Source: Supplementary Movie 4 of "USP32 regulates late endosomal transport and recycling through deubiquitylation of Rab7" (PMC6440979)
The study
The authors study USP32, a deubiquitylating enzyme (it removes ubiquitin from proteins), in cultured human cells. They deplete it with siRNA and examine the position, size, movement and cargo of endosomes, and how these relate to the trans-Golgi network (TGN).

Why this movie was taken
It is a control. Live MelJuSo human melanoma cells treated with control siRNA (siCtrl) stably express TGN46-GFP (green, marks the TGN) and are labelled with Lysotracker DeepRed (magenta, marks acidified organelles). It is a single-panel confocal zoom on the perinuclear region, cropped from a wider movie (Supplementary Movie 3). Dashed white lines mark cell boundaries and nuclei as drawn at t=0; they do not follow later movement. The parent movie was taken at 5 s per frame and plays at 10 fps; this file has 150 frames and no printed clock. The scale bar is 10 µm in the parent movie; its length is not restated for this zoom.

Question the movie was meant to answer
In control cells, how do the TGN and acidified organelles move and lie relative to each other, and do they interact?

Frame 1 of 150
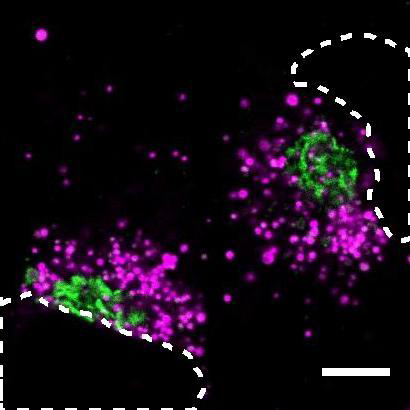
The trans-Golgi network (TGN) and the acidified endosomes and lysosomes form two neighbouring systems beside the nucleus in each of these two melanoma cells. The TGN sorts newly made proteins, including lysosomal enzymes, and receives receptors returning from endosomes; TGN46 itself cycles between the TGN and the cell surface. Lysotracker accumulates in strongly acidic lumens, so it marks mostly late endosomes and lysosomes. In other work, dynein draws these organelles along microtubules toward the cell centre, kinesins carry them outward, and ubiquitin-dependent tethering to the ER helps hold many near the nucleus. This control, with USP32 intact, will show how the two compartments normally move and meet.

At the start, both cells hold a compact TGN against the nucleus. One is a curved, net-like ring facing the nuclear indentation, with a few acidic organelles in its gaps; the other is a flatter ribbon along the nuclear edge. Acidic organelles crowd around each TGN, while scattered ones lie farther out. The two markers mostly adjoin rather than coincide, though a few acidic spots also carry weak TGN46-GFP, possibly endosomes containing cycling TGN46 or simply overlap within the optical section. A single frame cannot distinguish contact or exchange from crowding.

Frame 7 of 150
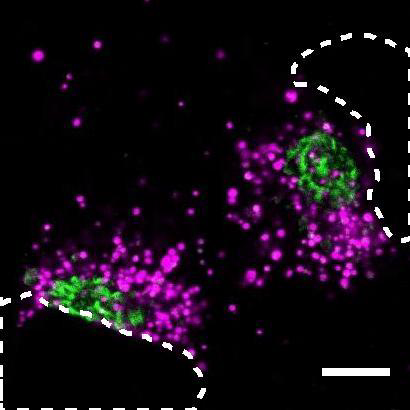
Over these 30 seconds or so, the TGN holds its place while acidic organelles move around it, so a stable sorting station sits within a mobile endolysosomal population. The ring and the ribbon keep their positions and overall form, with only small changes in their fine mesh. In the crowded perinuclear clouds, organelles mostly shuffle locally, probably restrained by tethers and neighbours. Farther out, they move more freely: one large organelle shifts during the first two intervals and then nearly stops, a stop-and-go pattern typical of motor-driven transport along microtubules.

Between the two clouds, a pair of large acidic organelles stays pressed together, then parts by frames 6–7. They may have been docked, or separating after fission; membrane continuity is not resolved. Acidic organelles still occupy the TGN's gaps, and small puncta with weak TGN46-GFP and Lysotracker persist outside it. These could be endosomes carrying cycling TGN46, but no transfer to or from the TGN is visible.

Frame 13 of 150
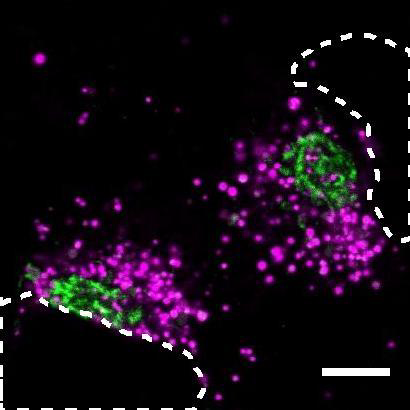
The acidic organelles keep re-sorting their neighbours around an almost stationary TGN, and they do so largely by making and losing contacts. At the outer edge of the cloud beside the ribbon-shaped TGN, a tight cluster of large organelles thins to a small group by frame 10, which holds together through frame 12 and has mostly dispersed by frame 13. Motors pulling individual members away could explain this, though some may have left the optical section. Facing it, on the other cell's side, what looks like one pair of large organelles turns repeatedly yet stays together, suggesting they are docked or tethered, with no visible fusion.

The clearest candidate meeting of the two systems lies away from the main TGN: from about frame 9, a faint TGN46-GFP patch accompanies acidic organelles, looks drawn out in frame 12, and is compact again at 13. It is probably a carrier or endosome holding cycling TGN46; proximity alone does not show cargo transfer.

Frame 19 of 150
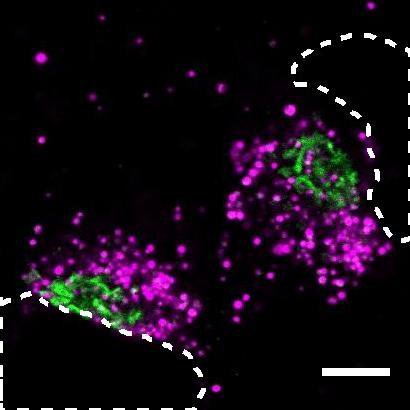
The acidic organelles are now gathering into groups in both cells while the TGN hardly moves. Beside the inner end of the ribbon, loosely spread organelles draw together by frames 18–19 into a compact rosette, clearly denser than its surroundings, probably through converging transport plus tethering. On the ring side, the large pair that kept turning together at the cloud's edge pivots, presses close in frame 15, and by frames 18–19 is probably part of a compact group of about four with the organelles that accompanied the faint TGN46-GFP patch. Members of both groups remain distinguishable, so fusion is not evident.

The TGN46-GFP patch stays beside these organelles through frame 16, weakens in 17 and is no longer clear in 18–19. The carrier may have moved out of focus or dispersed; its loss does not show delivery into the acidic organelles.

Nearer the ring, several acidic organelles form a short row, consistent with a common track. Those in the TGN's gaps also rearrange, and by frame 17 two or three are stacking into a short column inside the ring, close to TGN membrane without visible merging.

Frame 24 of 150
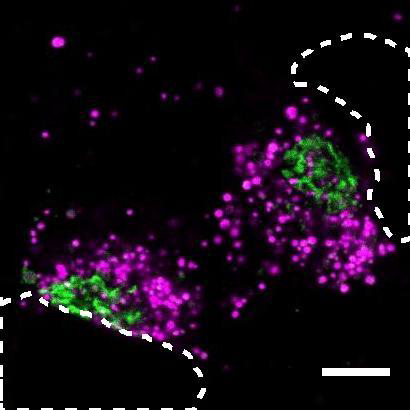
The acidic organelles form assemblies that differ in how long they last. The compact group of about four at the edge of the ring-side cloud loosens within 5–10 s, and by frames 22–24 its members are strung out in a loose chain reaching toward the other cell. They remain distinguishable throughout, so the gathering noted earlier was a transient association rather than the start of visible fusion. The rosette beside the ribbon, by contrast, stays packed through frame 24, so it is probably held by stronger tethering or a local trap. Far from the TGN, one large organelle moves out and back over frames 19–23, then makes a much larger jump by frame 24, as expected when motor engagement on microtubules is intermittent.

The ribbon stays put, and the ring has slid only about 1 µm toward the other cell since the start. A short column of two or three acidic organelles now stands in the ring's largest gap. Beyond the ribbon's far tip, a faint body carrying both TGN46-GFP and Lysotracker signal persists and becomes rounder. It may be an acidified endosome containing TGN46, though autofluorescence could look similar; no exchange with the TGN is evident.

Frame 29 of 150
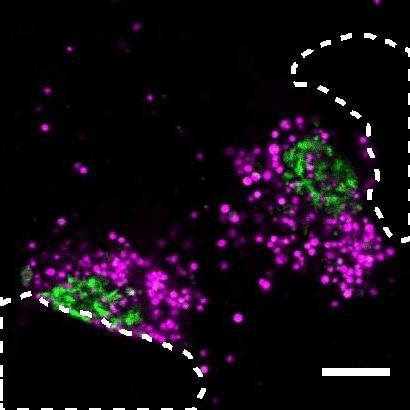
The acidic organelles show a clear contrast in mobility: those lodged in the TGN stay, while those outside keep changing partners. Within the ring, the short column of two or three has now held nearly the same place relative to the TGN since about frame 20, some 45 s, suggesting they are tethered to or caged by TGN membranes. Between the clouds, by contrast, a small cluster is still recognisable in frame 25, but by frame 26 mainly one large organelle remains, which then drifts only slightly. Dispersal of the others on microtubules or out of the optical section is likelier than fusion, though 5 s sampling cannot exclude it. The large organelle that jumped outward by frame 24 dims in the next frame and can no longer be followed.

At the ribbon's inner side, a small TGN46-GFP fragment has lain in the same place since about frame 17. Lysotracker signal overlaps it at first, is weaker around frames 22–26, and is strong again from 27 to 29. An acidic organelle may be meeting a piece of TGN and leaving it, or one endosome may carry both signals in a changing focus; cargo transfer is not shown. The rosette beside it stays packed.

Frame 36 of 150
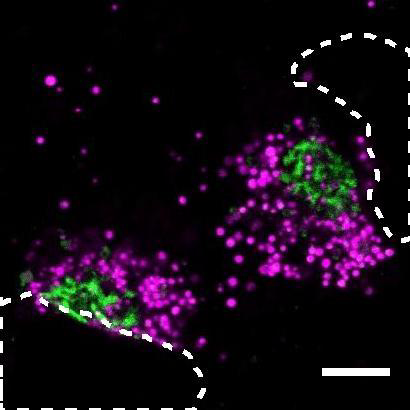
The acidic organelles form a new group while the TGN barely moves, again showing that they rearrange among themselves without displacing it. At the edge of the ring-side cloud, two or three organelles come together by frames 30–31, pack tightly by frame 34, and remain a cluster at frame 36. Such clusters probably reflect converging microtubule transport plus short-lived tethering; separate members are still visible, so fusion is not evident. The short column inside the ring remains, extending its residence to roughly 80 s and strengthening the case for tethering or caging. The rosette beside the ribbon also lasts, ragged around frames 32–34 and round again by 36.

A faint TGN46-GFP patch accompanies acidic organelles outside the ring again, most clearly in frames 33–34. If it is the earlier carrier, its disappearance was more likely a focus change than delivery. Beside the ribbon, the Lysotracker part of the doubly labelled spot is lost by frames 33–34 while its TGN46-GFP part stays, so the acidic partner was probably a passing neighbour rather than the same organelle. Outward of the ribbon, two faint TGN46-GFP bodies appear at the cloud's outer edge. These may be carriers or endosomes, but none is seen leaving the TGN.

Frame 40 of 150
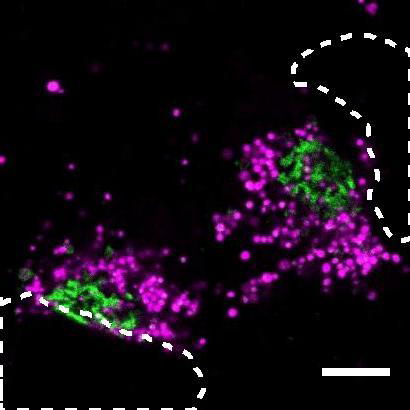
The acidic organelles switch from clumped to linear order within seconds, which points to microtubule tracks organising them around a slowly moving TGN. The cluster at the edge of the ring-side cloud is still tight in frame 37, but by frame 38 it has broken up. Organelles there then lie along an oblique chain running out from the crowded cloud, while nearer the ring four or five form a short, straight row in frame 39 that partly persists in frame 40. Individual identities are lost in the 5 s gaps, so which cluster members joined the chain is uncertain. Motors pulling them onto shared tracks is the likeliest cause, although ER contacts could also align them.

The column inside the ring stays, now for about 100 s, although the ring itself has crept nearly 2 µm toward the other cell since the start; the column is therefore carried with the TGN. Along the cloud's outer edge, faint TGN46-GFP remains beside a small group of acidic organelles that draws closer together by frame 40. This is repeated proximity, but neither fusion nor transfer is evident.

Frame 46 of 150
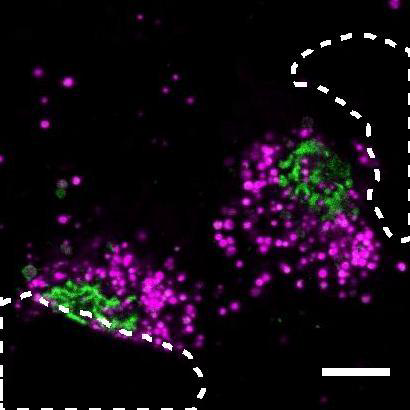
The acidic organelles now loosen several of their groupings, showing that much of this perinuclear crowd is held by reversible contacts. Beside the ribbon, the small outer cluster comes apart over frames 41–43, leaving separate organelles along the cloud's edge, while the larger rosette next to it stays packed, now for more than 2 min. Between the clouds, part of the oblique chain packs into an elongated group in frames 43–44, then thins to a touching pair by frame 46. Intermittent motor pulls against weak tethers would explain this turnover, though some members may have left the optical section.

The TGN does not follow these movements, and the column inside the ring remains in place within it, now for about 130 s. At the ring-side cloud's edge, the faint TGN46-GFP fades after frame 41 while its acidic neighbours spread apart, so their proximity was temporary. Far from the ribbon, two TGN46-GFP bodies, one hollow and one with more Lysotracker signal, lie near an acidic organelle in frames 45–46. They are probably peripheral endosomes or carriers; their origin is unresolved.

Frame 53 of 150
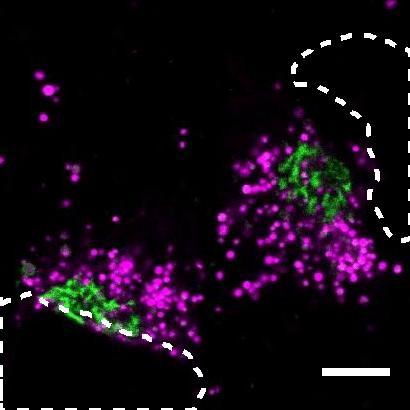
The acidic organelles again fall into lines beside the ring of TGN, and where these lines form suggests they reuse preferred tracks. Along the lower edge of the ring-side cloud, organelles are scattered in frames 49–51, then four or five string into an oblique chain by frame 52, close to where the earlier chain dissolved, and largely persist in frame 53. At the outer edge, a loose group breaks up by frame 48, forms a curved file over frames 51–52, and then separates again. Both are consistent with microtubules that outlast the traffic on them, though no microtubules are labelled and ER contacts could contribute.

A short row from frame 51 to 53 reaches toward the ring's outer rim, bringing acidic organelles close to TGN membrane without visible merging. The column inside the ring remains, now for about 165 s, while the ring has drifted some 2.6 µm in all. Beside the ribbon the rosette is still packed, and by frame 53 organelles beside the ribbon's middle begin to crowd into a second group. Far from the ribbon, a faint doubly labelled body touches an acidic organelle in frame 53; it may be an endosome carrying TGN46, but continuity with the earlier pair is uncertain.

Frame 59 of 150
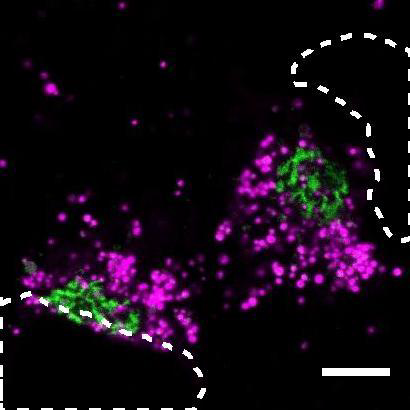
The acidic organelles at the lower edge of the ring-side cloud now behave as a loosely linked group. Their oblique chain tightens in frame 54, bends into a hook at 55, packs into about four at 56, then opens into a line again by 59. A chain that folds cannot be held by one straight track alone, so reversible tethers between members probably contribute. Its return to a similar orientation still fits a preferred microtubule path, though members may have exchanged between frames.

The short row reaching the ring's outer rim persists until about frame 58, roughly 35 s, then bunches against its neighbours. This contact outlasts most groupings outside the TGN, but shows no visible merging. The column inside the ring is still distinct, now for over 3 min, and moves with the ring, which has shifted about 3 µm in all.

Beside the ribbon's middle, organelles condense into a second rosette, dense by frame 59, while the first loosens into a spiky cluster next to it; a trap or tethers can evidently act at more than one site. Beyond that cloud, more separate acidic organelles appear by frames 57–59, probably through outward transport or entry into focus. The faint doubly labelled body at the ribbon's far tip persists, now with acidic organelles crowded beside it.

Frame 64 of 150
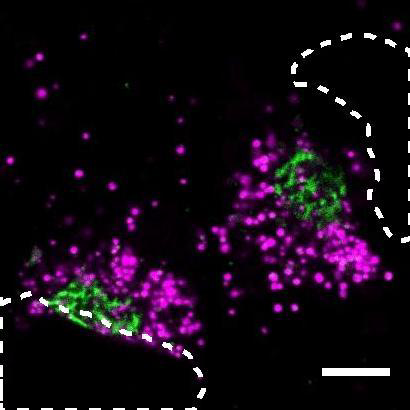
The acidic organelles now break ranks along the lower edge of the ring-side cloud, showing how weakly their chains are held together. The oblique chain swings steeper in frame 60, splits into small groups at 61, and by 62 is reduced to scattered singles. Most are lost by 63, through fast transport or by leaving the optical section. At the cloud's outer edge, a compact group instead unfolds into a bent file by 63–64 with its members still close, so tethering probably differs between groups. Beside the ribbon's middle, the second rosette is densest around frame 61 and begins to loosen by 64.

Between the clouds, a small acidic pair carrying weak TGN46-GFP stays together over frames 62–64. It is probably an endosome holding cycling TGN46 beside a lysosome, but no transfer is resolved.

The ribbon stays put, but the ring is sliding toward the other cell at about 1 µm per minute, its fastest so far, and carries its acidic column with it. Beyond the ribbon's far tip, the doubly labelled body, nearly stationary until 63, shifts away from the nucleus and becomes irregular at 64. It is therefore not permanently fixed there, though its identity remains uncertain.

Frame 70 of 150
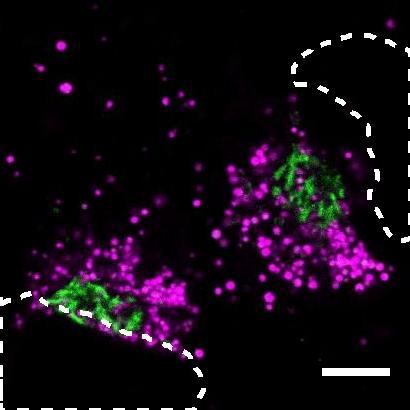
The acidic organelles beside the ribbon-shaped TGN redistribute within their own cloud: the rosette at its inner end packs into a dense block by frames 68–70, while the second rosette, beside the ribbon's middle, dissolves into separate organelles after about 90 s. Local transport and reversible contacts probably reshape the crowd without needing this TGN to move.

Between the clouds, the bent file breaks up by frame 66. One large organelle then stays almost still through frame 70, about 20 s, as small neighbours shift around it, suggesting that it is tethered or has disengaged from its motors. In contrast, a faint body with TGN46-GFP and Lysotracker signal travels along the ring-side cloud's outer edge from frame 65, with a brief reversal at 67. Its stop-and-go but net directed path fits microtubule transport of an endosome carrying TGN46. It may come from the earlier doubly labelled pair, but does not visibly reach either TGN.

The doubly labelled body beyond the ribbon's tip is lost by frame 67, through movement or defocus. The ring keeps sliding toward the other cell, about 4 µm in all by now, and its acidic column, over 4 min old, travels with it.

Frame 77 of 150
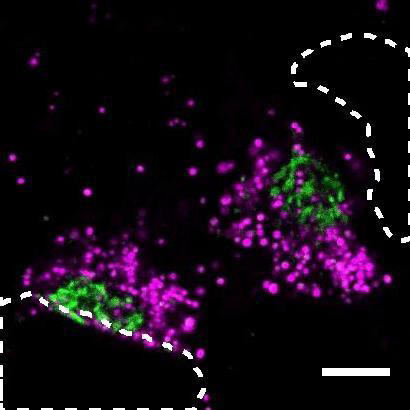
The ribbon-side acidic crowd relaxes while its TGN stays in place, adding to the evidence that this packing is reversible. The dense block persists through frame 73, then opens, and by frame 77 its outer members splay into short files pointing away from the TGN. Loosened contacts plus outward, probably kinesin-driven pull would produce this. A large acidic body also appears at the cloud's outer edge by frame 76, either carried in, brought into focus or formed by unresolved neighbours packing together.

Between the clouds, two organelles touch in frame 72, barely part in 73 and touch again in 74, but by 75 only one is clear. It is no larger or brighter than the bigger partner had been before they met, so the smaller one probably left or went out of focus rather than fusing. At the ring-side cloud, an oblique row in frames 71–73 bunches into a compact group by 75, so line-to-cluster switching continues.

The column of about three acidic organelles is still sharp inside the ring, now for nearly 5 min. Weak TGN46-GFP appears beside acidic organelles between the clouds around frames 72–73, but too intermittently to show exchange.

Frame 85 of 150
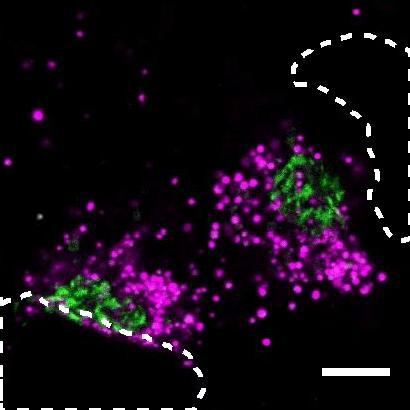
The acidic organelles around the ribbon-shaped TGN both condense and spread, while this TGN stays in place. The short files at the cloud's outer edge give way to a dense block beside the ribbon's inner end by frames 81–82, which persists to frame 85. The group nearer the ribbon's middle instead thins, leaving a loose oblique line reaching outward by 85. Opposing motor pulls and reversible contacts could produce both outcomes. More separate organelles also occupy the gap between the clouds by frame 85, through dispersal or entry into focus.

On the ring-side edge, a short file forms by frame 81 and remains recognisable through 85, about 20 s. At that cloud's lower edge, two organelles part, come close again and separate, without visible fusion.

Outward of the ribbon, a small spot with both TGN46-GFP and Lysotracker signal brightens from frame 78 and stays almost still through 85, the clearest doubly labelled body yet and probably an acidified endosome holding TGN46. Nearby, a faint, hollow-looking TGN46-GFP body is steady from about frame 80; its limiting membrane may carry TGN46. Acidic neighbours lie close to it, but no transfer is evident. The ring's acidic column persists, now for over 5 min.

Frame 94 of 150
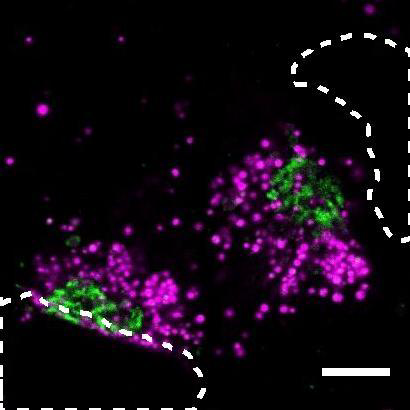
The acidic organelles beside the ribbon-shaped TGN sort themselves into more distinct groups. The dense block at its inner end, at first continuous with organelles along the nuclear edge, narrows and rounds into a compact rosette again by frame 94, at the site where the first one formed, while those nearer the nucleus loosen and spread outward. Its members remain individually visible, so this looks like mutual tethering or a shared trap rather than fusion.

At the ring-side edge, organelles draw into a long curved file by frame 88, which breaks up by 91. By 94 a steep chain runs out from beneath the ring, roughly 6 µm from where the earlier oblique chains lay and at a different angle, so it probably follows another track. In contrast, one large peripheral organelle barely moves for about 45 s, probably tethered or disengaged from motors.

The hollow TGN46-GFP body outward of the ribbon persists, now for about 70 s, with acidic organelles repeatedly beside it, and the small doubly labelled spot stays within about 2 µm. A similar faint body stays among the ring-side organelles from frame 87 to 94 without visibly merging, so proximity alone does not bring fusion here. The ring's acidic column remains, after about 6 min.

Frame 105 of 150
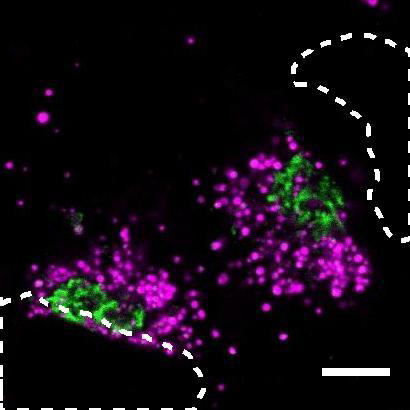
The acidic organelles now separate into lasting and fleeting assemblies around the TGN. The rosette beside the ribbon's inner end changes outline but stays packed for the whole 55 s, and by frames 103–105 a second compact group gathers between it and the nucleus. By contrast, the steep chain below the ring dissolves by frame 99, and compact groups lie near its site by 105. Stronger tethering or a shared trap could preserve the rosette.

The ring of TGN, hardly shifting now, changes within: beside its persistent acidic column a gap opens by frames 103–105 to about 2 µm, filled by broad, dim Lysotracker signal. An enlarged, weakly acidic compartment may be pressing the TGN membranes apart, though out-of-focus organelles could look similar.

The hollow TGN46-GFP body outward of the ribbon shifts slightly away from the nucleus by frame 96, then stays nearly still. A spot carrying both TGN46-GFP and Lysotracker lies against its outer side from about 98 to 103, and one lies against its nuclear side at 104–105; whether this is one spot that moved round is unresolved. This fits docking with an acidified neighbour, but transfer is not resolved. The similar body among the ring-side organelles fades after frame 101, through movement or defocus.

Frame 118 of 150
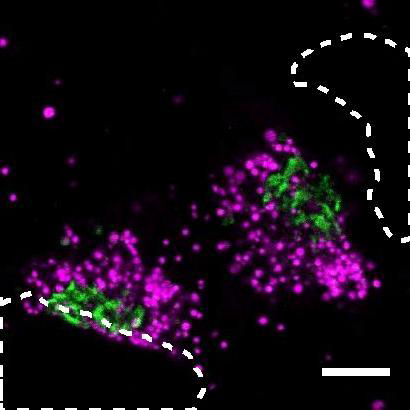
The acidic organelles show that even their most durable assembly is a crowd held by reversible restraint. The rosette beside the ribbon's inner end stays packed through frame 116, then becomes ragged and elongated by 118, while the second group between it and the nucleus has already loosened by 107–111. Along that cloud's outer edge, organelles bunch at 116 and string into a curved file by 118. Tethers giving way to motor pull would explain this. On the ring side, organelles beside the nucleus pack into a dense block by 118, and a large organelle and a short row gather at the ring's tip.

The gap inside the ring widens to about 2.5 by 1.7 µm around frames 110–116, still filled with dim Lysotracker signal, and narrows by 118. TGN membranes therefore part around this compartment and begin to close again, while the acidic column beside it keeps its place.

Outward of the ribbon, the doubly labelled spot stays against the hollow TGN46-GFP body through frame 109, a contact of about 25 s, then lies some 3 µm away at 110. They separate without visible merging. A second faint TGN46-GFP body accompanies the first from about frame 109. The faint body among the ring-side organelles is visible again from 114 to 118, making defocus the likelier reason for its earlier loss.

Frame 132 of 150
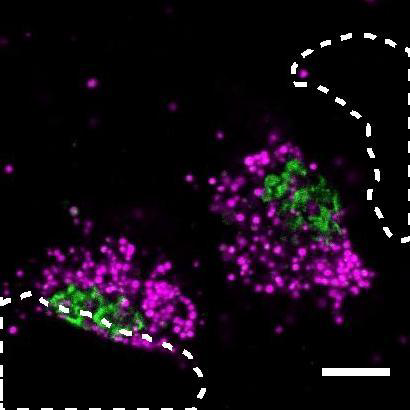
The acidic organelles beside the ribbon-shaped TGN pull back together, so the rosette's raggedness at frame 118 was a fluctuation rather than the start of its breakdown. The rosette is rounder by frame 123 and still tightly packed at 132, with individual members visible. Outer neighbours, scattered at first, collect into a curved file hugging its far side by 130–132, while the space between the clouds empties. Inward, probably dynein-driven transport plus renewed tethering would explain this, though defocus could remove some of the isolated organelles. At that cloud's outer edge, the earlier file gives way by 123; a small cluster tightens by 130 and loosens by 132.

On the ring side, the dense block becomes less regular, and a short file extends outward from it at 125 and again at 132. Inside the ring, the dim gap has shrunk, and the acidic column is fainter but still there after more than 9 min.

Outward of the ribbon, the doubly labelled spot that had touched the hollow body stays nearly still until about frame 130, then lies some 5 µm farther from the nucleus by 132. That is about 0.5 µm/s, a speed expected of microtubule motors, so a long-held body can abruptly re-engage transport. It dims at 130, so this link is probable; transfer remains unresolved.

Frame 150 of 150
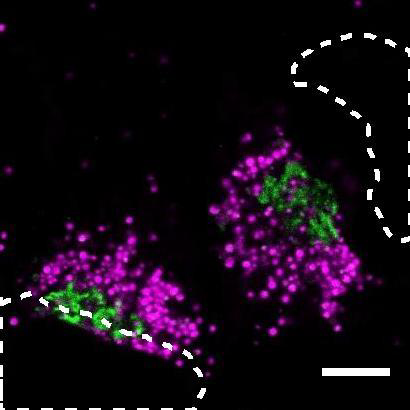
The acidic organelles end the movie still exchanging neighbours around slowly changing TGNs. The rosette beside the ribbon loosens by frame 138, with its curved file gone, then repacks by 147. At 150 it is an elongated block running into organelles along the nuclear edge, so its persistence reflects repeated regrouping, probably through tethers and a local trap. On the ring side, a curved file lines the cloud's outer edge at 141 and dissolves by 144–147; an oblique row lies beside the ring's outer rim at 150.

The doubly labelled body outward of the ribbon does not drift steadily: it probably moves out until 134, comes back about 4 µm by 137, then runs out about 7 µm by 144 and is lost by 147. Such reversals suggest competing motors on microtubules, followed by defocus or departure. The faint TGN46-GFP body at the ring-side edge remains beside acidic neighbours without visible merging.

Over about 12 min, control cells thus keep each TGN compact within a mobile but retained endolysosomal crowd. The ribbon shifts little, whereas the ring moves about 6 µm toward the other cell together with its cloud and, until it fades near the end, its acidic column. Proximity is frequent, but this movie does not resolve cargo transfer.

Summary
The TGN sorts newly made and recycling proteins. It sits beside the nucleus within a crowd of acidified late endosomes and lysosomes, which microtubule motors and membrane tethers probably distribute. In other work on the same cell line, the ER ligase RNF26 restrains this perinuclear cloud, including TGN46 vesicles (PMC4930482).

Over about 12 min, the acidic organelles exchange neighbours within seconds but keep their overall perinuclear crowding. Below the ring-shaped TGN, oblique chains form and break repeatedly (about 3–5 min). Beside the ribbon-shaped TGN, a rosette forms at about 1.5 min and is loosened and rebuilt until the end; a second one lasts about 1.5 min (frames 53–66). Sparse organelles farther out make occasional larger jumps.

The TGN changes more slowly. The ring and its acidic cloud move about 6 µm toward the other cell and along the nuclear side, fastest (about 1 µm/min) around frames 53–70, and the ring becomes less regular. A gap of about 2 µm holding dim Lysotracker signal opens in it around frames 103–117. The ribbon moves only about 1.4 µm. No fusion or cargo transfer is resolved.

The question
Partly answered. Movement and arrangement are clear: acidic organelles cluster against and around each TGN (frames 1, 29, 59, 85 and 150), largely adjoining it rather than coinciding, and their arrangement changes far faster than the TGN's. A few stand as a column in the ring's gap from about frame 20 to beyond 130, over 9 min, moving with the ring.

Interaction is not settled. The best cases are a TGN46-GFP fragment by the ribbon that Lysotracker overlaps intermittently (frames 17–33), a bright doubly labelled spot (frames 78–94), and a 25 s contact between a hollow TGN46-GFP body and a doubly labelled spot, which then separate (frames 104–110). These fit transient contact or shared cargo, but focus changes, 5 s sampling and optical overlap leave alternatives. This control alone cannot show what USP32 contributes; in the companion movie of USP32-depleted cells, TGN46-GFP rims many acidified organelles, which is rare here.

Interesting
1. The ring and its acidic cloud move together (frames 1–150). All seven TGNs measured in the wider movie shift partly the same way, so shared drift may contribute, but by unequal amounts; the ring moves almost 5 µm relative to the ribbon. A common centrosomal microtubule array, or motion of the whole cell or nucleus, could explain this. Label centrosome and nucleus, and depolymerise microtubules.

2. An acidic column persists inside the TGN ring (frames 20–132) and travels with it, while organelles outside rearrange. This could mean membrane contact sites or physical caging. I am confident of the residence, but not of its cause or of individual identities. Fast volumetric imaging, electron tomography and disruption of candidate tethers would distinguish them.

3. The rosette beside the ribbon rebuilds at one site after loosening (frames 19–52, 94–116, 123–132 and 147), and oblique chains recur near one site below the ring (frames 40, 52 and 59), although the chain at frame 94 lies elsewhere. A local trap and preferred tracks could explain these. I am moderately confident of the recurrence, since members may exchange. Image labelled microtubules and ER, photoactivate single organelles, and inhibit dynein.

